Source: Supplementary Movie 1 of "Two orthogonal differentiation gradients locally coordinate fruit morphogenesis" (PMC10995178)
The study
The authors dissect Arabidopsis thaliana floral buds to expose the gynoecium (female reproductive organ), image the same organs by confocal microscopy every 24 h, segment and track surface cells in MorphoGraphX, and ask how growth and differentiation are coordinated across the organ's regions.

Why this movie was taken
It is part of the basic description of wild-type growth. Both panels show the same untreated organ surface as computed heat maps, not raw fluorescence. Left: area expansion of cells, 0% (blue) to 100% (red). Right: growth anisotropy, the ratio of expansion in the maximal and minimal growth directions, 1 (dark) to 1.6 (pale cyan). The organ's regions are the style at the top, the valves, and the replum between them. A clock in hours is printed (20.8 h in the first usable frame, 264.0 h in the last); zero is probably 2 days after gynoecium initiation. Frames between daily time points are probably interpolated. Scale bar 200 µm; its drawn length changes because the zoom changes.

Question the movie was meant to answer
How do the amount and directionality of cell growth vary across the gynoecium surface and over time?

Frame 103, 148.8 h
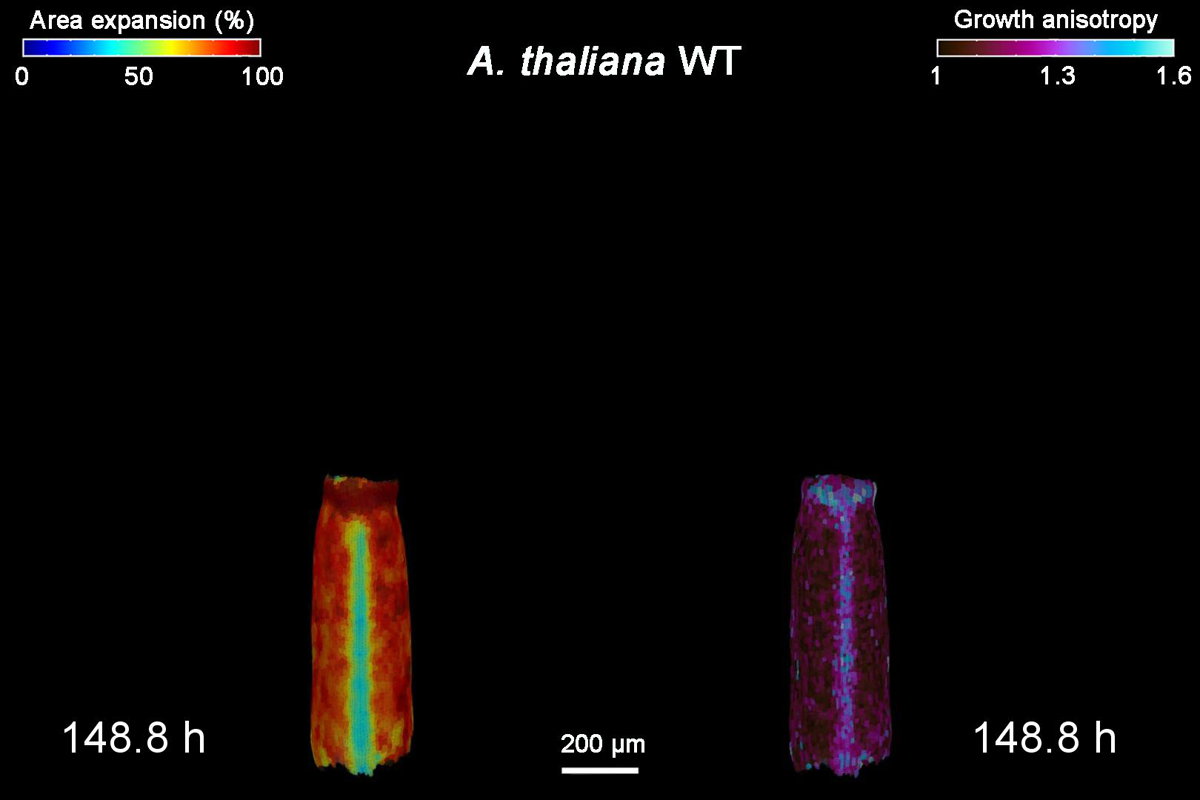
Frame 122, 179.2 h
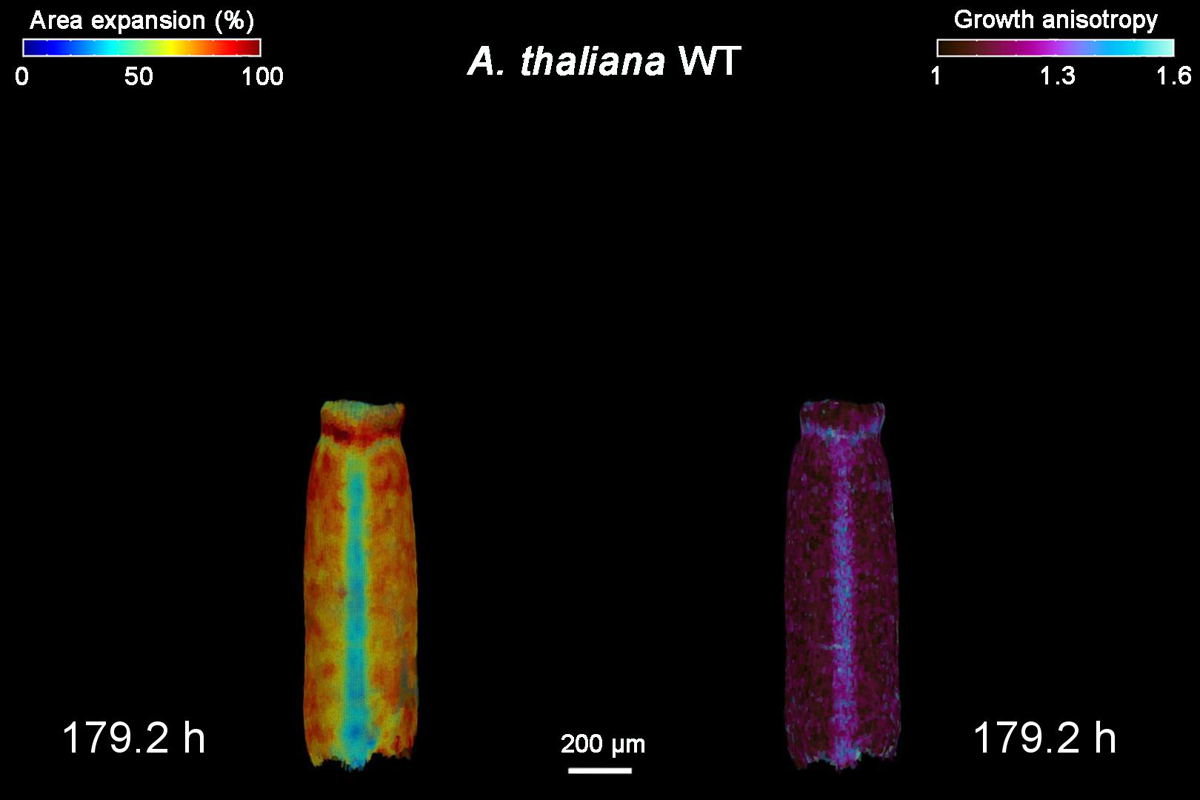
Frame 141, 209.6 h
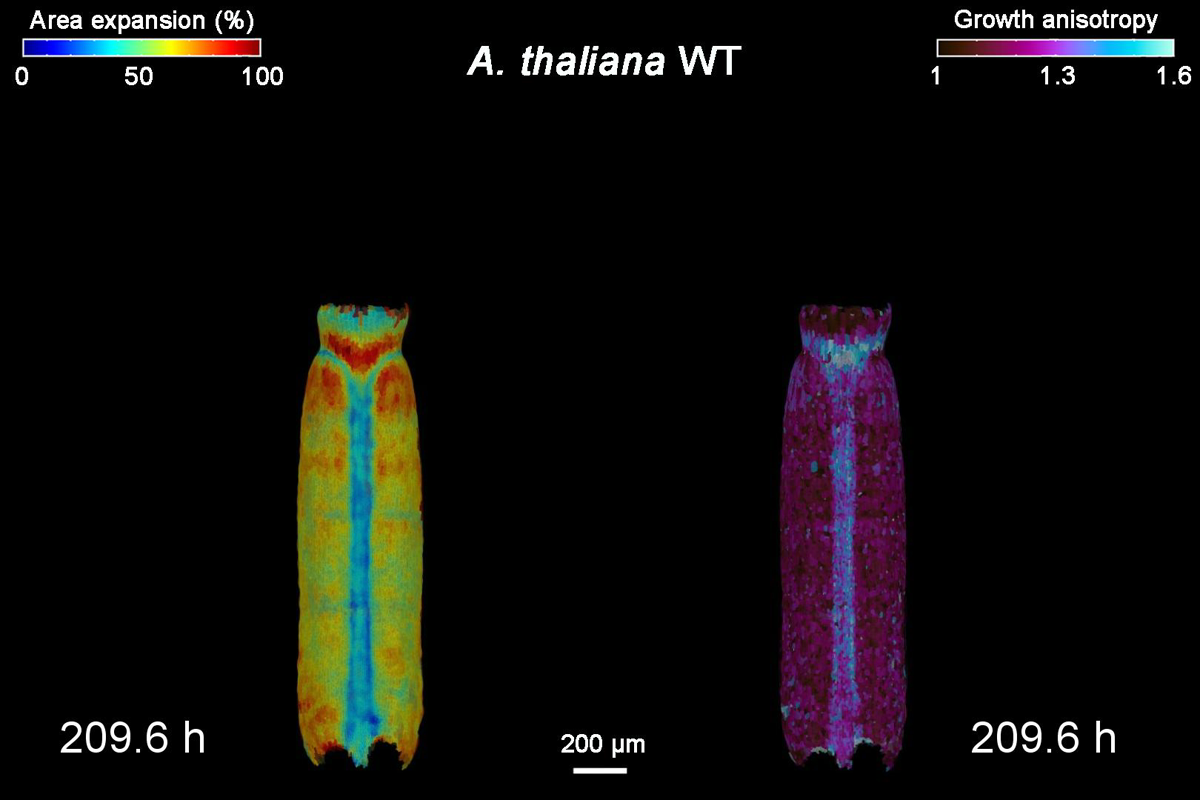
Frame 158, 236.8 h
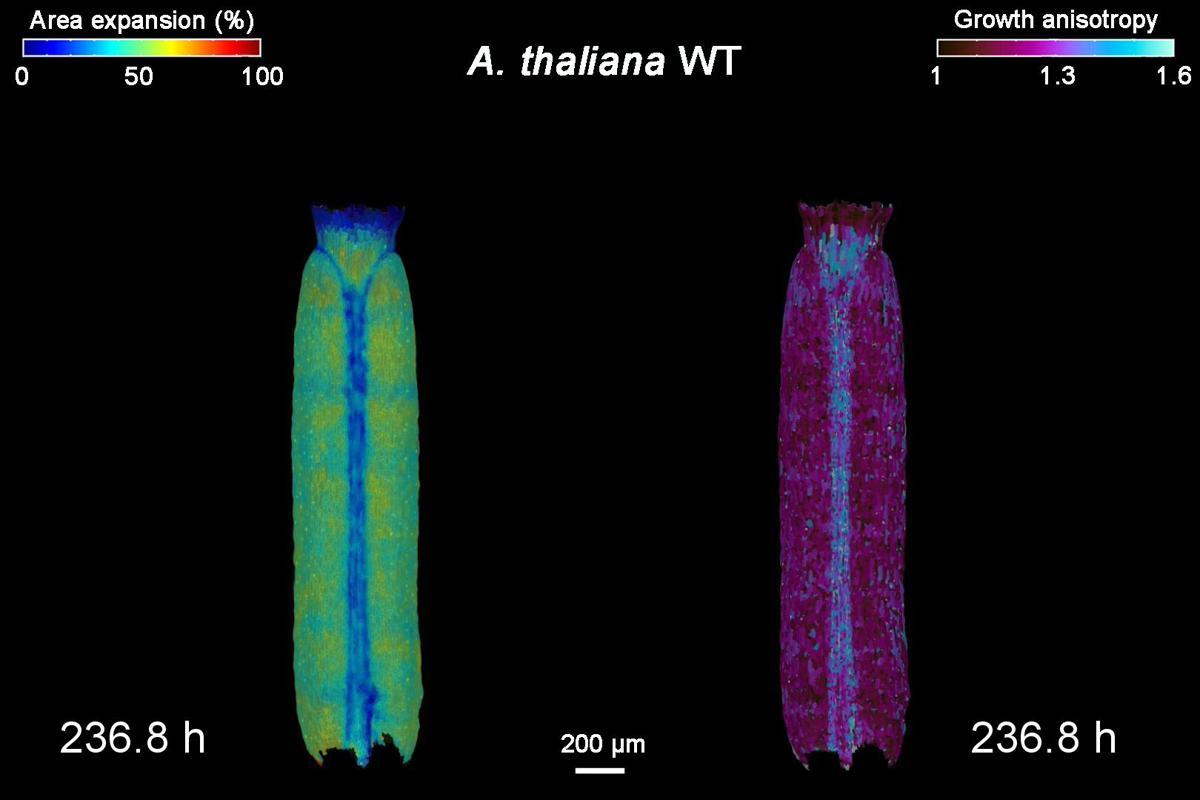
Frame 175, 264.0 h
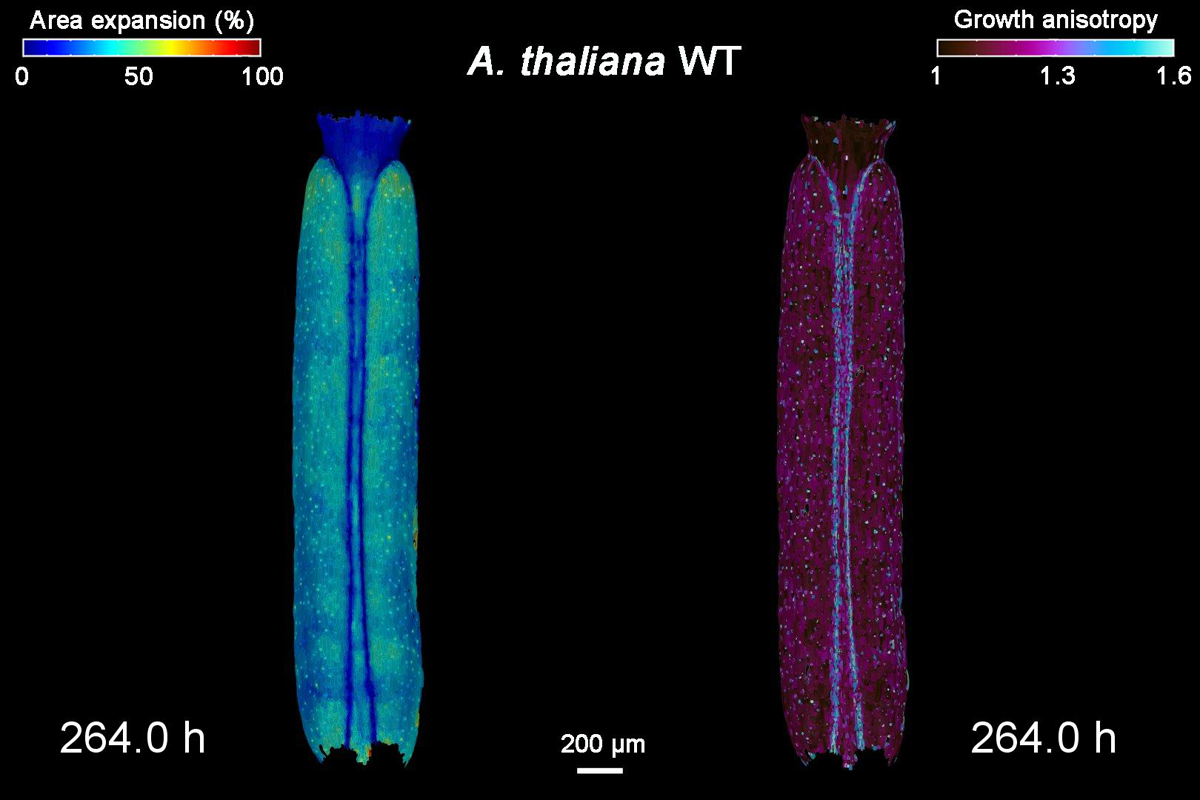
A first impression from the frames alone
Paired transient growth pads form at the valve shoulders. The frames show mirror-image fast oval zones at both valve tops from about 187 h, strongest around 209-214 h and faded by about 235 h, while the rest of the valve slows. The slow arch lies between these pads and the fast style base. In at least one pad the fast area looks ring-like around slower cells. Established knowledge: in Capsella, local growth at the valve shoulders helps produce a heart-shaped fruit. Inference: Arabidopsis may have a brief, weaker shoulder programme that rounds the valve tops, or these cells may simply be delayed in slowing. The surface curves strongly here.

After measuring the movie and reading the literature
Valve shoulders briefly outgrow the rest
In the one Arabidopsis pistil shown, the upper corners of both fruit walls keep growing fast for about two days while the rest slows, with a burst of lengthwise growth on the second day, which the source paper already reports.

What could not be tested comes first. Only one wild-type organ is shown, raw image stacks and cell lineages are not available, and no cause can be tested from this movie.

Within that organ the pads are there, at the tops of 2 of 2 valves and in both growth intervals ending at 192 h and 216 h. At 216 h pad cells expanded by 76 and 77%, against 61 and 60% lower down; by 240 h the difference was gone. A slower arch, 56-60%, lies just above.

I then followed the same tissue back, using the movie's own lengthwise growth. The method predicts earlier organ lengths within 3.5%. From 168 to 216 h pad area growth went 79, 79, 76% on the left and 81, 74, 77% on the right: held, not raised. Lengthwise growth went from 38 to 46% and from 35 to 45%, while widthwise growth fell. Among ten windows along each valve, the pad had the largest length gain and smallest area loss in both valves. So slowing is late and there is a burst of elongation. The last interval alone is less clear: other windows gained up to 5.8 points in length, against 7.8 and 6.9 in the pads, and some right-valve windows lost no area.

Artefacts matter. Growth was measured on the curved surface, which makes foreshortening unlikely. Hand-stitched stacks leave horizontal bands across valves and replum, and one may sharpen the lower pad edge. As the whole cause this is unlikely, since the pads follow the arch on both sides. The ring shape is not secure.

No other movie is an independent repeat. Movies 2 and 3 show the same growth series. Organs lacking valves or a normal style show no paired pads, but are too altered to isolate a cause.

The source paper already reports this: a transient increase at the valve tops at 11 DAI, shown for area and length, discussed with auxin, style-identity genes and Capsella. A referee objected that the slow boundary makes a style gradient 'invading' the valve hard to accept, and the authors later withdrew their simulations. The published division and cell-size maps show no obvious pad by eye. In Capsella, shoulder growth involves auxin, IND and STM; that link is untested here.

Little is left as new: area holds while length rises, in one organ. Tracked cells in the paper's three time-lapse series would settle it.

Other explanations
1. Stitching artefact. Stacks of large organs were stitched by hand and horizontal bands cross valves and replum (correlation 0.47-0.64 at 216 h). A dip in replum growth near 300 um coincides with the lower pad edge, so a seam may sharpen it. As sole cause about 0.1: the pads follow the arch on both sides, last two intervals and rank 1 of 10 windows twice. Needs raw stacks or replicates; neither available.
2. Curvature artefact, about 0.05: surface-based measures; width growth is not similarly inflated. Raw mesh not available.
3. Delayed slowing only, about 0.2: fits area, not the length rise.
4. Capsella-like programme (IND/STM, proliferation), about 0.1: the published division map shows no obvious pad at 10-11 DAI, by eye; IND, STM and auxin were not imaged in these pads in the movies.
5. Style gradient entering the valve (authors): the slow arch speaks against simple continuity, as a reviewer also said. Not excluded.

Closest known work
Nearest: PMC10995178 (source, opened): same pads, timing, length emphasis and Capsella comparison. Left as new: only that area growth holds rather than rises while length rises.
PMC11757149 (opened, passages): Capsella live imaging, stages 12-14; shoulder growth and proliferation linked to STM; same site, different species, later stage.
PMC6428689 (opened, passages): auxin maxima and IND at Capsella valve tips; no Arabidopsis shoulder growth map in passages read.
PMC5047655 (opened, passages): clones and models of both fruits; Capsella shoulders form after fertilisation.
PMC12277207 (opened, passages): commentary on the source paper; shoulders not mentioned in passages read.
Trigueros 2009 (NGA3/STY1): not opened, known through the source and review file.

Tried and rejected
Not runnable here: replicate organs, single-cell lineages, raw stacks for seams, IND or auxin tests, Capsella stage matching. Run: back-mapping with 20-um offsets and ranking against 9 other windows per valve; it supports the length rise over 168-216 h, but only weakly over 192-216 h alone. Ring-shaped pad: not established. True rise in area: not found (0 of 2 valves over 168-216 h; right valve +3.2 from 192 to 216 h after an earlier fall). The 144 h map sits near the 86% cap (about 85), so earlier area growth was at least as high. Artefact as whole cause: unlikely, but seams may set the lower edge.

